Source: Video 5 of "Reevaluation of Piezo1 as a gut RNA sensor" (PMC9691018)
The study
An earlier report proposed that the stretch-gated channel Piezo1 senses single-stranded RNA from gut microbes. The authors re-test this with calcium imaging and electrical recordings in several cell lines, applying synthetic RNA, fecal material and control compounds.

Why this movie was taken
RIN14B is a rat pancreatic endocrine line, used as a model of gut enterochromaffin cells, that natively expresses Piezo1. Cells were transiently transfected with the calcium sensor GCaMP6s (shown in grey, brighter when calcium rises). During the recording they are exposed to 25 µg/mL RNA purified from mouse feces, then to 10 µM ionomycin, a calcium ionophore used as a maximal-signal control. Solutions are added by pipette; a label marks ionomycin. Single widefield view, ×10 objective, about 5 min in total; 1 s of video is 30 s of real time. No gadolinium (channel blocker) is mentioned for this movie. The printed scale bar reads 10 µm, but the cells look too small for that, so it may be mislabelled.

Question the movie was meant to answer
Does calcium in RIN14B cells change during exposure to fecal RNA, and if so in which cells and when, compared with ionomycin?

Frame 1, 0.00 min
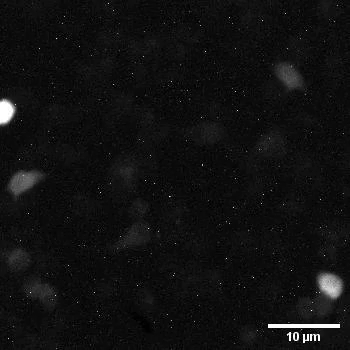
RIN14B cells are excitable endocrine cells that stand in here for gut enterochromaffin cells, which release serotonin when cytosolic calcium rises. Resting cells generally hold that calcium near 100 nM by pumping it out across the plasma membrane and into the ER, against a roughly ten-thousand-fold gradient. Opening Piezo1, a stretch-gated cation channel, would admit calcium and sodium, and the depolarization could recruit voltage-gated calcium channels. If fecal RNA activates Piezo1, calcium should rise soon after the RNA arrives, in many cells. Ionomycin bypasses receptors and channels by carrying calcium across membranes, so it shows which cells have a working sensor and how much signal they can still gain.

Most visible cells now look to be at low calcium: they are faint, with GCaMP6s filling their rounded or tapered bodies. A few are moderately bright, one compact cell is brighter, and a round cell at the edge of the field is saturated, so a further rise there would be hard to see. Because transient transfection gives each cell a different sensor dose, one frame cannot separate high expression from high calcium; the saturated cell may also be unhealthy and calcium-loaded. Many neighbours barely exceed the background and may be weakly transfected or only autofluorescent. No response can be judged yet; each cell must serve as its own baseline.

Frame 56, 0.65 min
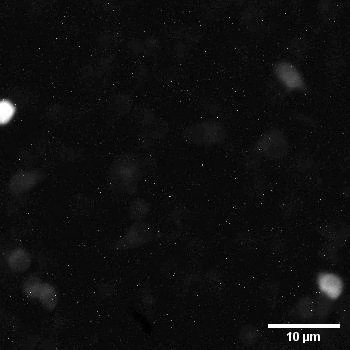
Individual RIN14B cells are moving calcium on their own schedules. The compact bright cell brightens over the first 10 to 20 s, holds a plateau, then drops within about 10 s to slightly below its starting level. The tapered cell near the saturated one loses most of its excess signal in the first 10 s, rebounds slightly near 0.35 min, then fades. The elongated upper cell falls by almost half within 10 s, then climbs back in two steps. The lower cell of the touching pair brightens from about 0.1 to 0.5 min, and its partner follows more weakly near 0.5 min; both then dim. Bleaching should dim all cells together, so these opposite changes point to calcium itself, and the tapered cell's initial brightness was at least partly raised calcium.

This pattern fits spontaneous activity: probably bursts of electrical firing that open voltage-gated calcium channels, as primary enterochromaffin cells fire spontaneously (PMC5688111), or ER release, ended when channels close and pumps clear the calcium. GCaMP6s decays over seconds, so it smooths individual spikes. The moment of RNA addition is not marked, but no shared rise suggests a common stimulus. A later RNA response must stand out from this uncoordinated background.

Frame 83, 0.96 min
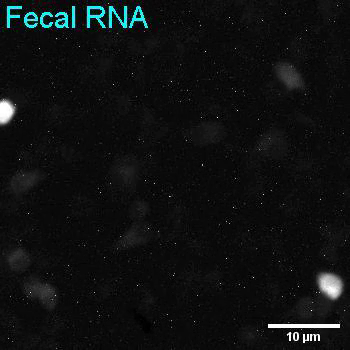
Fecal RNA is now labelled, and over roughly the next 15 s the RIN14B population does not raise its calcium together. The addition is marked after all: its label appears between 0.65 and 0.71 min, so the earlier activity preceded RNA and is a true baseline. The faint cells stay faint, the touching pair stays near its previous level with only a small bump in its lower cell, and the elongated cell above rises modestly by about 0.70 min and falls back by 0.96 min, continuing its baseline wavering.

The compact bright cell gains most, rising to about 0.80 min, sagging, then partly recovering. Because it already made a similar rise before RNA, another spontaneous burst is the simpler explanation, though one cell cannot rule out a contribution from RNA.

If RNA gated Piezo1 directly, calcium should enter within seconds of arrival, in many cells. Pipette flow could also stretch membranes, yet no shared rise appears. The label need not mark the moment the solution meets the cells, so RNA may still be on its way and a later response remains possible. The saturated cell remains uninformative.

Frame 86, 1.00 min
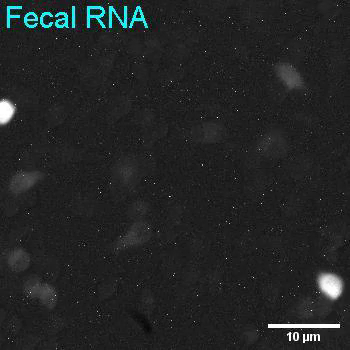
The RIN14B cells show no clear shared calcium rise in these 2 to 3 s, even though the whole field brightens. The increase covers cell-free areas about as much as cells, so GCaMP6s bound to calcium inside cells cannot explain it. Most faint cells keep similar or lower contrast against their surroundings, and the elongated upper cell barely brightens. The added light probably comes from outside the cells, as the pipette disturbs the bath or the added solution itself glows. The study's other recordings, including one with synthetic RNA, brighten in the same way at almost the same time when the first solution is added, so fecal fluorescence is not needed to explain it.

The tapered cell near the saturated one stands out slightly more, and the compact cell is somewhat brighter. Both were active before RNA, and a small focus shift could contribute, so neither is yet evidence of Piezo1 opening.

This glow therefore probably marks the solution's arrival, about 18 s after the label. The earlier quiet stretch is then more baseline rather than evidence against a response. From here, cells must be judged against this higher background.

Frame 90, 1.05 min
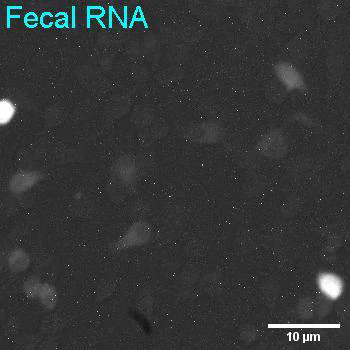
Fecal RNA still produces no clear shared calcium rise in the RIN14B cells over these 3 s. The cell-free background brightens again, by about as much as most cells do, so the added light still comes mainly from outside the cytosol. A dark object near the bottom, probably debris, now stands out as a silhouette, which fits glowing solution or scattered light around and behind it.

A few cells become easier to distinguish: the tapered mid-field cell, the diffuse cell above it, and some very faint profiles near the elongated upper cell. They could be starting a small calcium rise, through Piezo1 or another route. However, a small cell just above the tapered one becomes less distinct, and the touching pair gains no contrast, so a slight focus change as fluid arrives is at least as likely. True calcium entry should keep building above background over the next seconds. The compact cell stays high, near saturation, much as in its pre-RNA burst.

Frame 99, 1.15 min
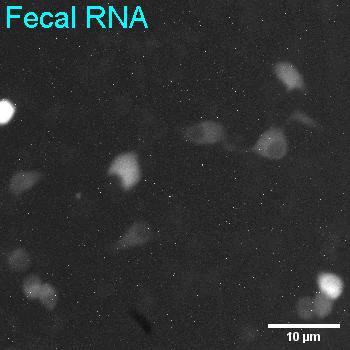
Several RIN14B cells now raise cytosolic calcium within about 6 s of each other, the first response to stand out from the uncoordinated baseline. The diffuse cell above the tapered mid-field cell leads, jumping to high signal within about 3 s, while the elongated upper cell and the spindle below it rise more modestly. By 1.15 min the two mid-field cells to their side, the touching pair and the two cells beside the compact one have joined. The background falls meanwhile, so GCaMP6s is reporting calcium here, and the diffuse cell's slight gain at 1.05 min was probably the onset rather than focus.

Both tapered cells and the lone round cell do not rise, and the compact cell dims a little, so the response is selective. Staggered onsets could reflect uneven mixing, different receptor levels, or cells signalling to each other.

Piezo1 opening by RNA or flow would fit, but so would another receptor, such as TRPA1 (known in RIN14B cells) or a purinergic receptor, activated by a contaminant. Without a blocker, the route stays open.

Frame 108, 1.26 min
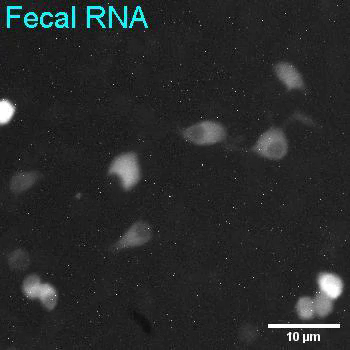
The calcium response is spreading through the RIN14B cells and building, which makes a shared stimulus more likely than chance bursts. Over about 6 s the touching pair, the two cells beside the compact one and the two mid-field cells keep gaining GCaMP6s signal while the background falls. The mid-field tapered cell, silent at 1.15 min, now joins. In the mid-field cells the cytosol now outshines a dark round region, probably the nucleus, since GCaMP6s is usually largely kept out of it.

The diffuse cell that led holds its plateau, so entry or ER release roughly balances clearance, although slow sensor decay helps. The spindle cell is already fading, and the lone round cell and the tapered cell near the saturated one still do not rise.

Piezo1 often inactivates within tens of milliseconds of a mechanical step, but in some native cells, such as endothelium, it stays open under force (PMC7539531), and a brief entry could also start a longer burst. The length of the rise therefore does not exclude a push from the pipette. A lingering chemical agonist acting on TRPA1 or another receptor, amplified by voltage-gated channels, fits as well; RNA holding Piezo1 open is not excluded.

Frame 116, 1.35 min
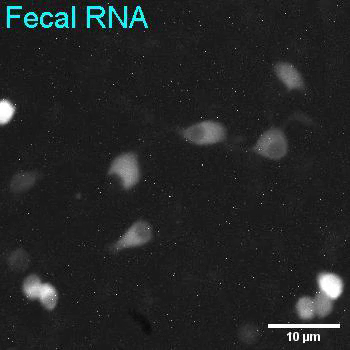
The RIN14B response is passing its shared upswing: early responders begin to recover while late ones are still loading calcium. Over these 5 to 6 s the mid-field tapered cell keeps gaining GCaMP6s signal, now including its narrow process, and the lower cell of the touching pair also brightens. A very faint cell near the bottom edge stands out slightly more, perhaps another late responder. Meanwhile the diffuse cell that led dims a little, as do the elongated upper cell and the right-hand mid-field cell, and the spindle has nearly faded. The background drops only slightly, so it cannot explain changes in both directions.

In the declining cells, clearance by pumps probably now exceeds calcium supply, through channel inactivation, receptor desensitization or the end of an electrical burst. Each cell seems to run its own transient after a common trigger, rather than following the bath concentration. The lone round cell stays unresponsive; ionomycin must show whether its sensor can report a rise.

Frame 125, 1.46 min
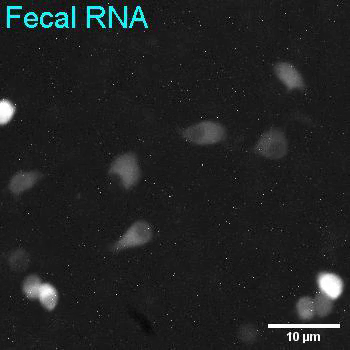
Most responding RIN14B cells are now clearing calcium, while two are still loading it. Over about 7 s the diffuse cell that led and both mid-field cells lose much of their GCaMP6s gain. The mid-field tapered cell, a late joiner, has passed its peak and dims only modestly. Cytosol-to-nucleus contrast also flattens in the left mid-field cell, as expected if cytosolic calcium is falling. Export and ER uptake probably now outpace supply; with RNA presumably still in the bath, this suggests channel closure or receptor desensitization, although dilution is possible.

The lower cell of the touching pair keeps rising as its partner fades, so contact does not synchronize them. The tapered cell near the saturated one brightens mainly after 1.41 min, so I classed it as a non-responder too early. Its onset lags the leaders by some 15 to 20 s, and because it was active before RNA, it may simply be bursting spontaneously. The compact cell stays near saturation; the lone round cell remains silent.

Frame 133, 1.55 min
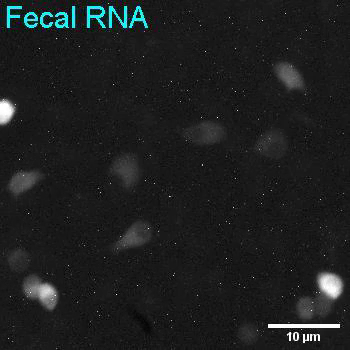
The RIN14B cells are ending their calcium transients even though the fecal RNA is presumably still in the bath, so its presence alone does not keep calcium supply high. Over these 5 to 6 s the diffuse cell that led and both mid-field cells lose most of their remaining GCaMP6s gain, and the mid-field tapered cell and the pair beside the compact cell dim too. The lower cell of the touching pair has now passed its peak, and the compact cell is slipping out of saturation. In the earliest responders the whole transient lasted about 25 to 30 s, much like the compact cell's pre-RNA burst. The stimulus may therefore have triggered a self-limiting burst of firing or ER release, ended by inactivation, desensitization or store depletion.

The elongated upper cell recovers only slightly, so clearance or residual entry differs between cells. The tapered cell near the saturated one still holds or gains signal, which argues against bleaching or a lamp change. The lone round cell remains silent.

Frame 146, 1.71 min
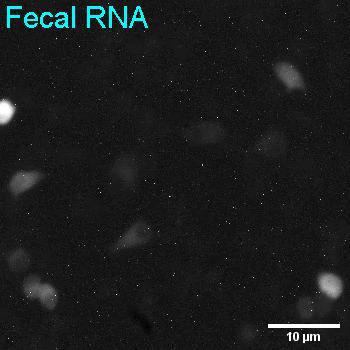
The RIN14B cells are completing their recovery, and most late responders now clear calcium too. Over these 9 to 10 s, the diffuse cell that led, both mid-field cells and the mid-field tapered cell fade, the first three to near background. The lower cell of the touching pair loses about half its signal and by 1.71 min is nearly level with its partner. The fall is steady, as expected if supply has shut off and pumps clear the load, although slow sensor unbinding contributes.

The compact cell leaves saturation and loses about a third of its signal, so it too is now clearing calcium. It had been high, with dips, since about 0.8 min, longer than its pre-RNA burst, so the stimulus may have prolonged its activity, or its bursts simply vary.

The tapered cell near the saturated one instead gains signal to a peak near 1.65 min and is only starting to fall, and the elongated upper cell dims only slightly, which again argues against bleaching or lost focus. The lone round cell stays silent. No second shared rise appears, so the response remains transient; desensitization, channel closure and agonist dilution are still indistinguishable.

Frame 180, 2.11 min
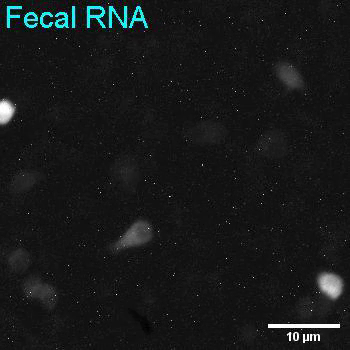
The RIN14B cells have returned to the uncoordinated calcium activity they showed before RNA. The mid-field tapered cell, which had nearly recovered, loads calcium again from about 1.71 to 1.85 min, then stays high with small fluctuations to 2.11 min. Its cytosol and process brighten around a darker, probably nuclear, region. The compact cell moves on its own schedule: it clears calcium to its lowest level so far by about 1.75 min, stays low until about 1.9 min, then loads again, gaining about 40% by 2.11 min. These staggered rises are probably spontaneous, since both cells were active before RNA; a repeat response to lingering agonist is possible. Either way, both can still raise calcium, so their recovery was not lasting exhaustion of stores or channels.

Meanwhile the tapered cell near the saturated one finally clears its calcium, mostly between 1.75 and 1.98 min, after a transient of roughly 30 s. The touching pair keeps fading, and the elongated upper cell declines slowly, suggesting weaker clearance or residual entry. The lone round cell stays silent.

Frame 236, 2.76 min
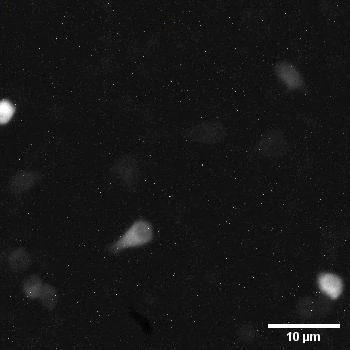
The RIN14B cells keep firing separate calcium transients, with no second shared response. The tapered cell near the saturated one starts loading calcium at about 2.25 min, peaks around 2.40 to 2.45 min and is back to baseline by 2.76 min, while its immediate neighbours do not follow. Because this cell also carried raised calcium before RNA, its late rise at 1.41 min now looks more like one of its own bursts than a delayed RNA response. The compact cell reloads to near saturation by about 2.35 min and then declines to its 2.11 min level. The elongated upper cell falls until about 2.45 min and then makes a small transient of its own near 2.65 min, so its long decline is not simply slow clearance.

The upper cell of the touching pair brightens briefly near 2.3 min and again by 2.76 min without its partner, so contact still does not synchronize them. Brief bursts of firing or ER release are the likely source.

The mid-field tapered cell stays high and climbs further in waves, gaining about half again by 2.76 min, so supply, probably through repeated firing or slow entry, slightly exceeds clearance. The RNA label disappears near 2.26 min with no shared change in the cells; no wash is described, so RNA may remain. The lone round cell still waits for ionomycin.

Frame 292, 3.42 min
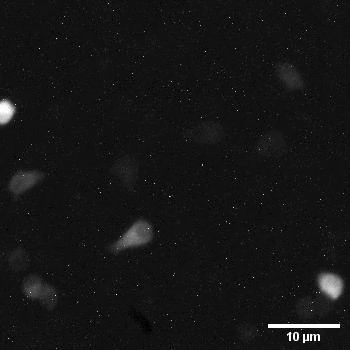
The RIN14B cells keep handling calcium independently, and one may be bursting at a slow pace. The tapered cell near the saturated one stays low from 2.76 to 3.32 min, then gains GCaMP6s signal within about 6 s. Its last three onsets, near 1.41, 2.25 and 3.35 min, are 50 to 65 s apart, which strengthens the view that the rise soon after RNA was its own burst. A slow cycle of firing or ER release and refilling could set this pace, although three onsets are few.

The compact cell falls to a low near 3.2 to 3.26 min, jumps by about a third by 3.31 min and is declining again by 3.42 min, another burst on its own schedule. The lower cell of the touching pair brightens alone near 3.15 to 3.21 min and falls back by 3.32 min, so it too can still raise calcium after its RNA-period response. The mid-field tapered cell loses about a third of its signal by 3.15 min and then recovers most of it, so its raised calcium is maintained by fluctuating supply rather than a fixed leak. The elongated upper cell loses about half its remaining signal, clearing its last small transient. The lone round cell fades slowly and gives no rise.

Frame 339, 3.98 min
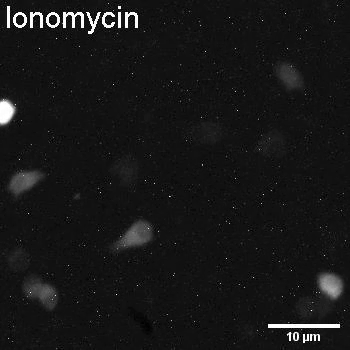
Ionomycin is now labelled, from between 3.69 and 3.79 min, but the RIN14B cells show no shared calcium rise over the next 11 to 17 s. The ionophore should load every cell regardless of receptors, yet the lone round cell and the faint mid-field cells stay dim, so it has probably not yet reached them at an effective dose. With RNA, too, the response came well after the label.

The lower cell of the touching pair starts to brighten just before the label, peaks near 3.81 min and stays above its earlier level, without its partner. It made a similar rise near 3.20 min, so this is probably another spontaneous burst rather than ionomycin. The compact cell clears some calcium, mostly by 3.61 min, before the label, leaving room to report a new rise. The tapered cell near the saturated one gains further until about 3.61 min and then holds, already longer than its last burst. The edge cell has regained full saturation after showing some internal shading at 3.42 min, so its calcium or sensor signal is not entirely fixed.

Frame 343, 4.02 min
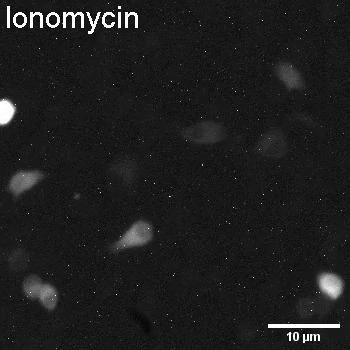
Ionomycin is now probably reaching the RIN14B cells and starting to load them with calcium, beginning with some cells before others. Within 2 to 3 s, the left mid-field cell rises from barely visible to clearly outlined, the right-hand one gains less, and the spindle just reappears. The compact cell and both cells of the touching pair brighten, and so do both tapered cells and, slightly, the elongated upper cell, although the tapered cells already carried raised calcium. The ionophore likely carries calcium in from the bath and out of the ER, which can add store-operated entry. The lone round cell, the two cells beside the compact one and the diffuse cell that led the RNA response do not yet clearly rise, so uneven mixing is likely.

The cell-free background also lifts slightly, as it did near 1.00 min, but too little to explain the left mid-field cell. Since this solution should lack fecal material, the earlier glow may also have come from pipetting rather than fluorescent extract. Each glow therefore probably marks when the solution really reached the cells. Flow or focus could contribute to the smaller gains; continued loading should separate them.

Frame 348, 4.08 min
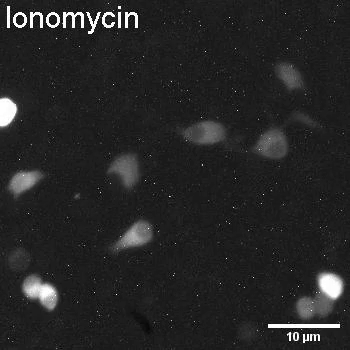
Ionomycin is now loading most of the RIN14B cells with calcium within the same 3 to 4 s, which confirms that the gains at 4.02 min were real loading rather than flow or focus. The diffuse cell jumps from barely visible to clearly outlined. Both mid-field cells, the touching pair and the two cells beside the compact one rise strongly, and the compact cell saturates again. The background rises only slightly again, far less than these cells, so GCaMP6s is reporting cytosolic calcium, probably from ionophore transport plus ER release and store-operated entry.

The diffuse cell led the RNA response but here follows the left mid-field cell. Onset order therefore differs between stimuli, though pipette placement may differ too.

Both tapered cells and the elongated upper cell also keep rising, by about 20 to 40% over the background. Their proportional gains are smaller than those of the faint cells, as expected for cells that start with more calcium-bound sensor. The lone round cell gains by more than half, the first sign that its sensor works.

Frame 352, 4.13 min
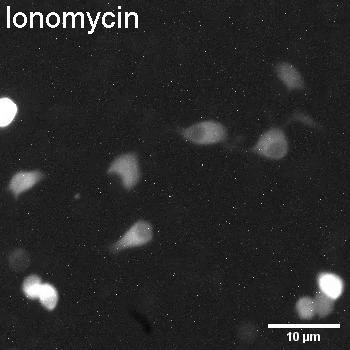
Ionomycin keeps loading calcium into the RIN14B cells, now in nearly all of them. Over these 3 s the diffuse cell, both mid-field cells and the two cells beside the compact one gain strongly, the left mid-field cell included although it loaded first. The touching pair rises until much of it saturates, hiding any further gain there. The cell-free background is almost steady, so these gains are cytosolic calcium.

The tapered cell near the saturated one also gains, well above the level of any of its own bursts. The mid-field tapered cell rises only slightly, but it already exceeds its long plateau, so its sensor was not calcium-bound to the limit there. It may now be close to a balance between ionophore supply and clearance, or to its sensor ceiling. The elongated upper cell gains a little too.

The lone round cell rises further, to about twice its level before ionomycin. It therefore has some working sensor and admits calcium, although its signal remains small. That peak is no higher than its signal when RNA arrived, so it had little visible headroom then, and its silence to RNA is weak evidence of a true non-response.

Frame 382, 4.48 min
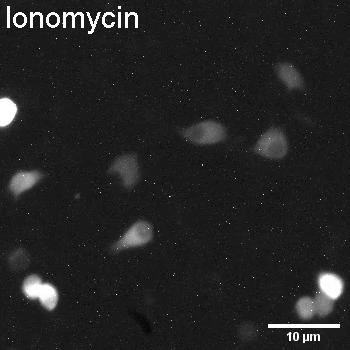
The RIN14B cells reach their ionomycin peak at about 4.15 to 4.27 min, and several are already clearing the load, so this control is not holding every cell at a steady maximum. Both mid-field cells and the spindle lose GCaMP6s signal gradually after about 4.2 min. The diffuse cell fades slowly at first, then loses about half its signal between 4.31 and 4.48 min. The two cells beside the compact one rise further until about 4.25 min and then start to fall. Much of the touching pair and the compact cell stay saturated, the lone round cell holds its gain and both tapered cells fade by less than a tenth, so bleaching or lamp drift cannot explain the selective fall.

Ionomycin can carry calcium as long as it is present, so in the fading cells pumps probably now outpace a supply that is shrinking as ER stores empty or the pipetted drug dilutes. Sensor leaking from damaged cells is possible, but the outlines stay intact. The diffuse and mid-field cells also recovered quickly after RNA, which suggests strong clearance and weakens the case that receptor desensitization alone ended that response. Peak ionomycin signal is therefore only an approximate ceiling.

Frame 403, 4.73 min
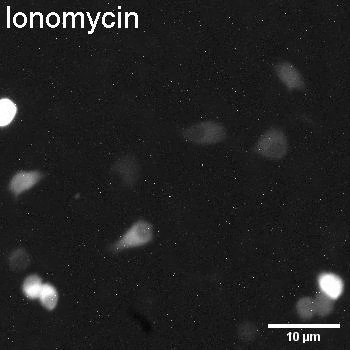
The RIN14B cells keep clearing the calcium loaded during ionomycin, and recovery now reaches cells that were holding it. Over these 15 s the diffuse cell falls nearly to background, both mid-field cells dim steadily, and the two cells beside the compact one lose much of their signal. Part of the touching pair leaves saturation, so its calcium or bound GCaMP6s is falling too. The tapered cells dim only modestly, the compact cell stays saturated and the lone round cell is unchanged, so a lamp or focus change is unlikely.

Supply is probably waning through drug dilution, emptied stores or closing entry channels, while calcium-activated plasma-membrane pumps export the load. In the study's HEK293 recordings, cells mostly keep their ionomycin signal over the same period, so the rapid loss here reflects these cells or this delivery.

Because both additions were followed by staggered transients in many of the same cells, starting within seconds of the bath glow, a shared effect of pipetting, such as flow-triggered ATP release, deserves weight. In the study's N2a recording, however, adding synthetic RNA brightened the bath without a shared rise, so pipetting is not always enough, although that cell line may differ. This movie shows no vehicle-only addition to test that in RIN14B.

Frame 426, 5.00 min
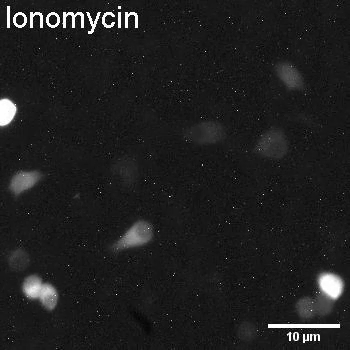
The RIN14B cells end the recording still clearing the calcium gained during ionomycin, with no new shared response. Over these 16 s the touching pair fades steadily until a bright core remains where the two cells meet or overlap. Both mid-field cells dim more slowly as they near rest, where pumps work less, and the diffuse cell is almost lost in the background. One of the two cells beside the compact one makes a small extra rise near 4.8 min before falling again, so individual supply can still flicker. The tapered cells still hold much of their signal, although the one near the saturated cell has lost about a third since its peak, and the compact and edge cells stay saturated, so their calcium cannot be followed. The lone round cell keeps most of its ionomycin gain, so it has working sensor. However, its signal when RNA arrived was already as high as this, and its silence then is weak evidence of non-response.

Overall, many cells showed a staggered, self-limiting rise after fecal RNA, against spontaneous activity; most of them rose again after ionomycin. This movie cannot separate RNA from contaminants or pipetting, nor identify the channel. The study's other experiments found that such responses do not require Piezo1.

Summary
RIN14B cells keep cytosolic calcium low with pumps and raise it by channel entry or ER release. From 0 to 0.65 min, individual cells rose and fell independently, probably through spontaneous firing. The fecal RNA label appeared near 0.70 min, but the bath brightened only at 1.00 min, probably marking true arrival; a shared rise then emerged between 1.05 and 1.15 min. The diffuse mid-field cell led. Others followed over about 10 to 15 s, and most had largely recovered by 1.71 min, so supply probably shut down while pumps cleared the load.

Independent activity then resumed. One tapered cell loaded again from 1.71 min and stayed high in waves, the tapered cell near the saturated one burst repeatedly, and the compact cell emptied and refilled several times. Ionomycin was labelled by 3.79 min and began loading cells near 4.02 min, with a broad rise by 4.08 min that reached nearly every visible cell. Several cells were clearing calcium by 4.48 min and most by 5.00 min, so the ionophore did not hold a maximal signal. The saturated edge cell remained uninformative.

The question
The movie answers this partly. Calcium does rise during fecal RNA: at 1.15 min the diffuse cell, both mid-field cells, spindle, elongated upper cell, touching pair and two cells beside the compact one are above baseline (compare 0.96 min). The mid-field tapered cell joins by 1.26 min, and most responders recover by 1.71 min. Ionomycin raises the same cells between 4.02 and 4.13 min, plus both tapered cells and the lone round cell, which gave no RNA rise but had little headroom then. In unsaturated responders the RNA peak was about 0.7 to 1.4 times the ionomycin peak, but fading makes ionomycin an uncertain ceiling. The movie cannot identify RNA or Piezo1 as the cause; the study's other experiments found such responses independent of Piezo1.

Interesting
1. Both additions were followed, within seconds of the bath glow, by staggered, self-limiting rises in overlapping cells. Flow-triggered ATP release could contribute to both, although N2a cells in the same study showed no shared rise when synthetic RNA was added. Confidence is high in the similarity, low in the cause. Test with vehicle-only addition, steady perfusion, apyrase and purinergic blockers.

2. The mid-field tapered cell stayed elevated, in waves, from about 1.85 min to the end, while its neighbours recovered; ionomycin still raised it further. It may have entered repeated firing or slow calcium entry, either spontaneously or after stimulation. Confidence is high in the sustained elevation, low in the mechanism. Test with longer baselines, voltage recording, and L-type or store-operated channel blockers.

3. The tapered cell near the saturated one began rises near 1.41, 2.25 and 3.35 min, suggesting a slow intrinsic rhythm from firing or ER refilling. The first could still be a late RNA response. Confidence is low to moderate, with one cell and three onsets. Test with long unstimulated recordings, tetrodotoxin, nifedipine and thapsigargin.

